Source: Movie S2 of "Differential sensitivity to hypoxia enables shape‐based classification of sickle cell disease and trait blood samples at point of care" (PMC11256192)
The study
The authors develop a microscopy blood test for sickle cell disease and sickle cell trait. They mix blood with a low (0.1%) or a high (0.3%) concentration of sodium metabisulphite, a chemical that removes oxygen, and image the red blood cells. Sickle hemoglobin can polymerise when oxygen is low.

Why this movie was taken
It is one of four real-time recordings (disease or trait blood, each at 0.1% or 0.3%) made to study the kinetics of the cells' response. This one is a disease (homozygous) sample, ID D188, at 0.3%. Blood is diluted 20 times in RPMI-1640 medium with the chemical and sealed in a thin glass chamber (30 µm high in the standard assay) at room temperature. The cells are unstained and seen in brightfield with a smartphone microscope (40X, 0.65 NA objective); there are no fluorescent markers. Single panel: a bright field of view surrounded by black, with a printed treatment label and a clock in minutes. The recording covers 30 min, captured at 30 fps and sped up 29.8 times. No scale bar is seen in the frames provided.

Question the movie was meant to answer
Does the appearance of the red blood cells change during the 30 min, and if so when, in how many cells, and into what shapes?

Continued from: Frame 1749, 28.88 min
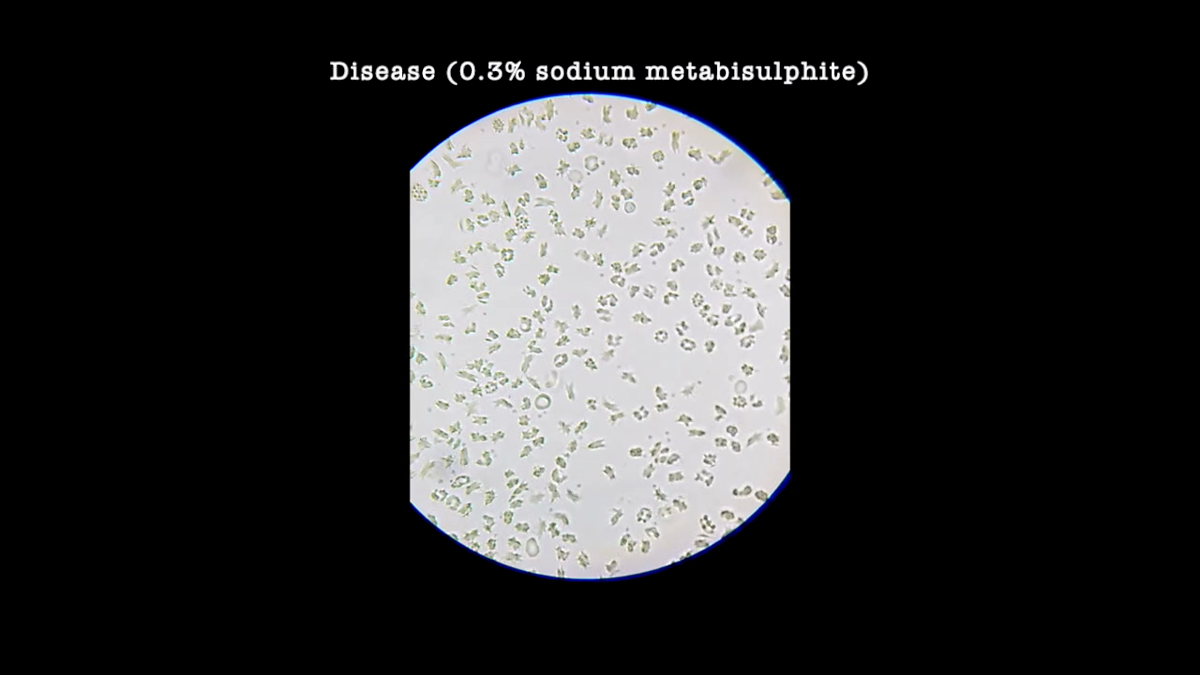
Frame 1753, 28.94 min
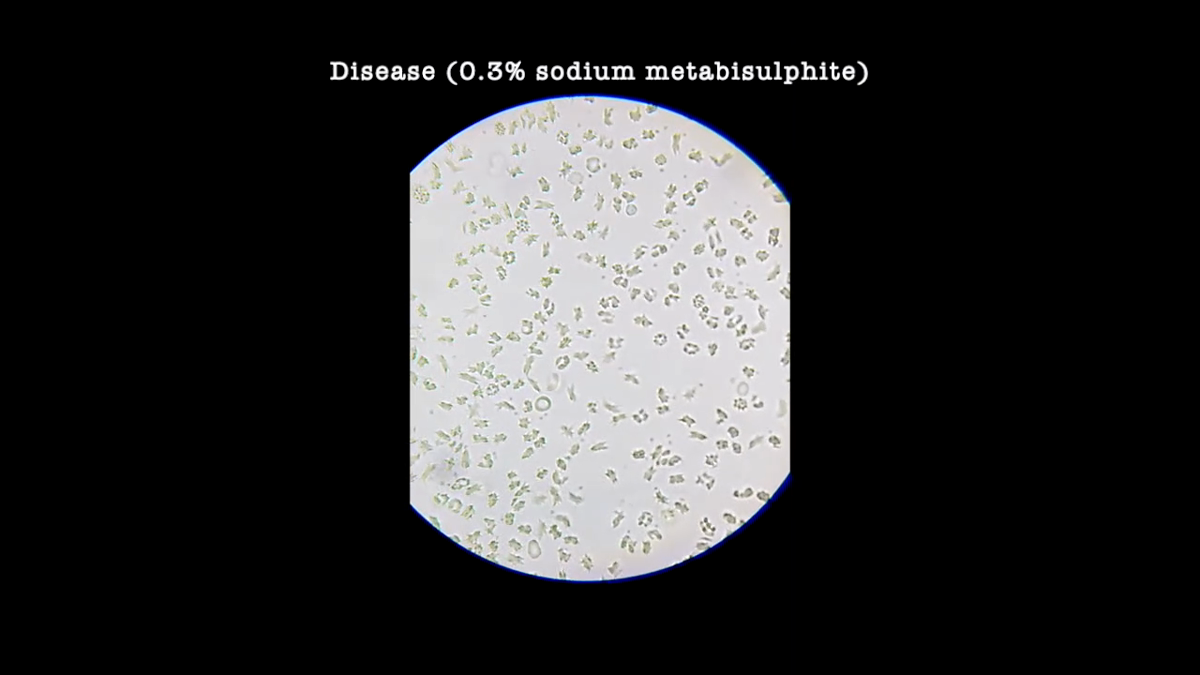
The red cells remain on their plateau: over these four seconds I can follow no disc collapsing and no deformed cell rounding up. Star-like, notched and spindle-shaped cells keep their points and their arrangement while the whole view shifts slightly. This is what fibres persisting in low oxygen should give, though so short an interval rules out only abrupt change.

The large ring below centre, the pale oval to its right and the oval near the lower margin stay smooth, still without fibres strong enough to distort them.

The pale crescent left of centre can be mistaken here for a faint oval with one shaded side, because it lies across a blurred bright spot that it has drifted onto. Its own curved outline is unchanged, so it has not unfolded, and it still reads as a lasting deformation, whether from late polymer or from folding of a thin cell.

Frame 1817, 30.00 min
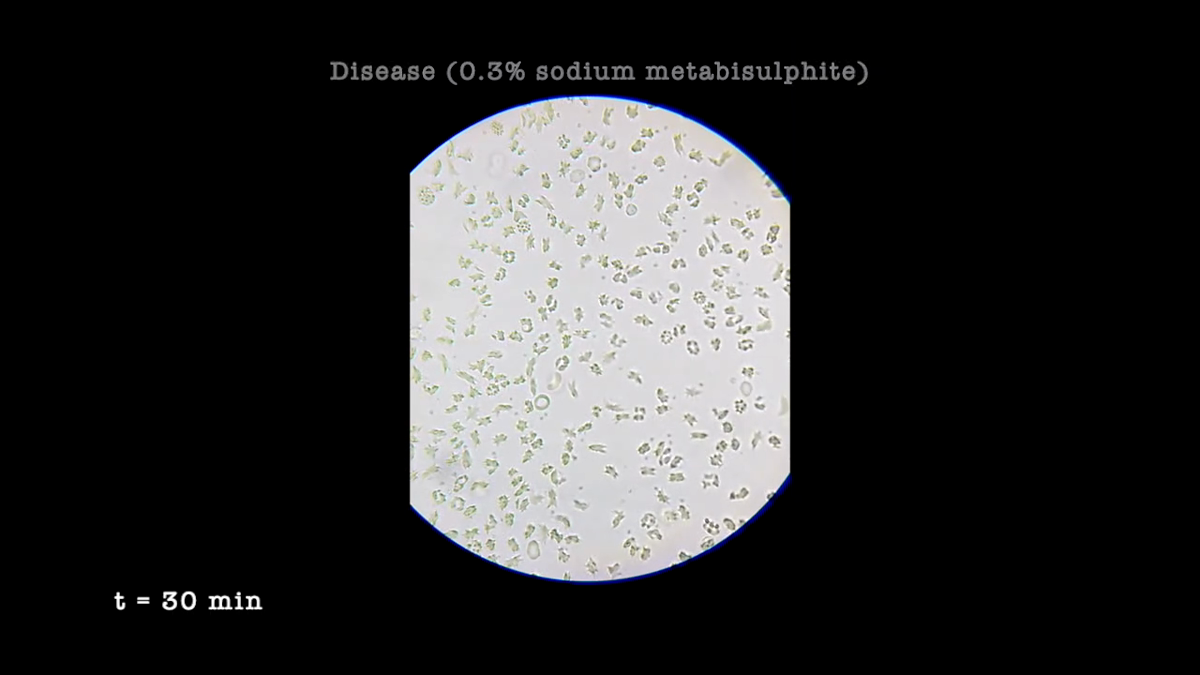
The red cells end the recording on their plateau: over this last minute I can follow no disc collapsing and no deformed cell rounding up. Star-like, notched and spindle-shaped cells drift and turn slightly but keep their points, as expected if polymer persists in low oxygen. The large ring below centre, the pale oval to its right and the oval near the lower margin finish smooth, and the pale cell left of centre finishes as a crescent.

Overall, shape change began at about 1.2 min, had removed roughly half the smooth discs by about 2.3 min and most by 4.6 min, then nearly stopped. That time course fits rapid deoxygenation, with a separate polymerisation delay in each cell, and the multi-pointed shapes fit many fibre domains. The field moved early, so the exact fraction responding cannot be counted from baseline. Without reoxygenation, the movie also cannot show which shapes are reversible, or fully separate polymer from crenation.

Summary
Metabisulphite consumes oxygen in the sealed chamber. Deoxygenated sickle hemoglobin can then join into stiff fibres that distort the membrane and its spectrin skeleton; this is known from other work, since the fibres are not visible here. At 0 min the red cells were mostly smooth discs and knobbed, crenated cells, with a few narrow or pointed forms. No sickling was evident through 0.73 min. The first disc collapsed at about 1.2 min and dozens had changed by 2.18 min. Each collapse took seconds: dark material gathered into one or two masses while the rest of the cell cleared and folded in. Most remaining discs had collapsed by 4.6 min, with stragglers until about 6 min. From 6.48 to 30 min the population held a plateau of star-like, notched and spindle-shaped cells. Two pale cells changed late (about 8 and 13.2 min), and a few never visibly distorted. No cell recovered its disc, as expected if oxygen stayed low. Staggered collapse among neighbours fits a separate polymerisation delay in each cell.

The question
Yes, appearance changes, and the movie answers this clearly for timing and shape but only partly for number. Change began at about 1.2 min, had removed roughly half the smooth discs by about 2.3 min, was largely complete by 4.6 min and plateaued by 6.48 min: compare 0.00 with 6.48 min, then 13.41, 20.68 and 30.00 min. Nearly all discs became compact, angular, notched, multi-pointed or spindle-shaped cells; long classic crescents were rare. About seven pale round or oval red cells persisted at 7.14 min, and at least three were still smooth at 30 min. A small, colourless round cell that also never changed is probably a white cell or ghost and should not be counted. The field moved by 2.26 min, so no exact fraction can be followed from baseline, and initial crenation blurs the count of truly sickled cells.

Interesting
First, a few pale red cells resist distortion for up to 30 min. Two of them, the large ring and the oval near the lower margin, carry about as much hemoglobin tint in total as their neighbours, spread over a wider disc, so they are probably not lysed; they may be dilute, rich in fetal hemoglobin or transfused. A third carries less and may be partly emptied. I am confident of their persistence but not its cause; fetal-hemoglobin staining and single-cell hemoglobin measurement after imaging would separate these.

Second, hemoglobin appears to gather into one or two dense masses seconds before the cell folds, and most cells end with several points. This could mean that rapid deoxygenation starts several polymer domains in one cell. In the companion recording of the same donor at 0.1%, most discs last past 6 min and nearly twice the share of cells (about 45% against 23%) end as elongated spindles or crescents, which fits fewer domains when oxygen falls slowly; other work also ties sickled shape to deoxygenation rate (PMC11008125). I am moderately sure of the sequence, less of the mechanism; polarised-light imaging would test it.

Third, crenated cells lose regular knobs and become few-lobed, so polymer may override, or be guided by, an existing membrane shape. My confidence is low to moderate because focus varies and crenation can mimic spikes. Tracking the same cells through reoxygenation, with hemoglobin AA blood and a no-metabisulphite control, would show whether knobs return and which shapes are irreversible.

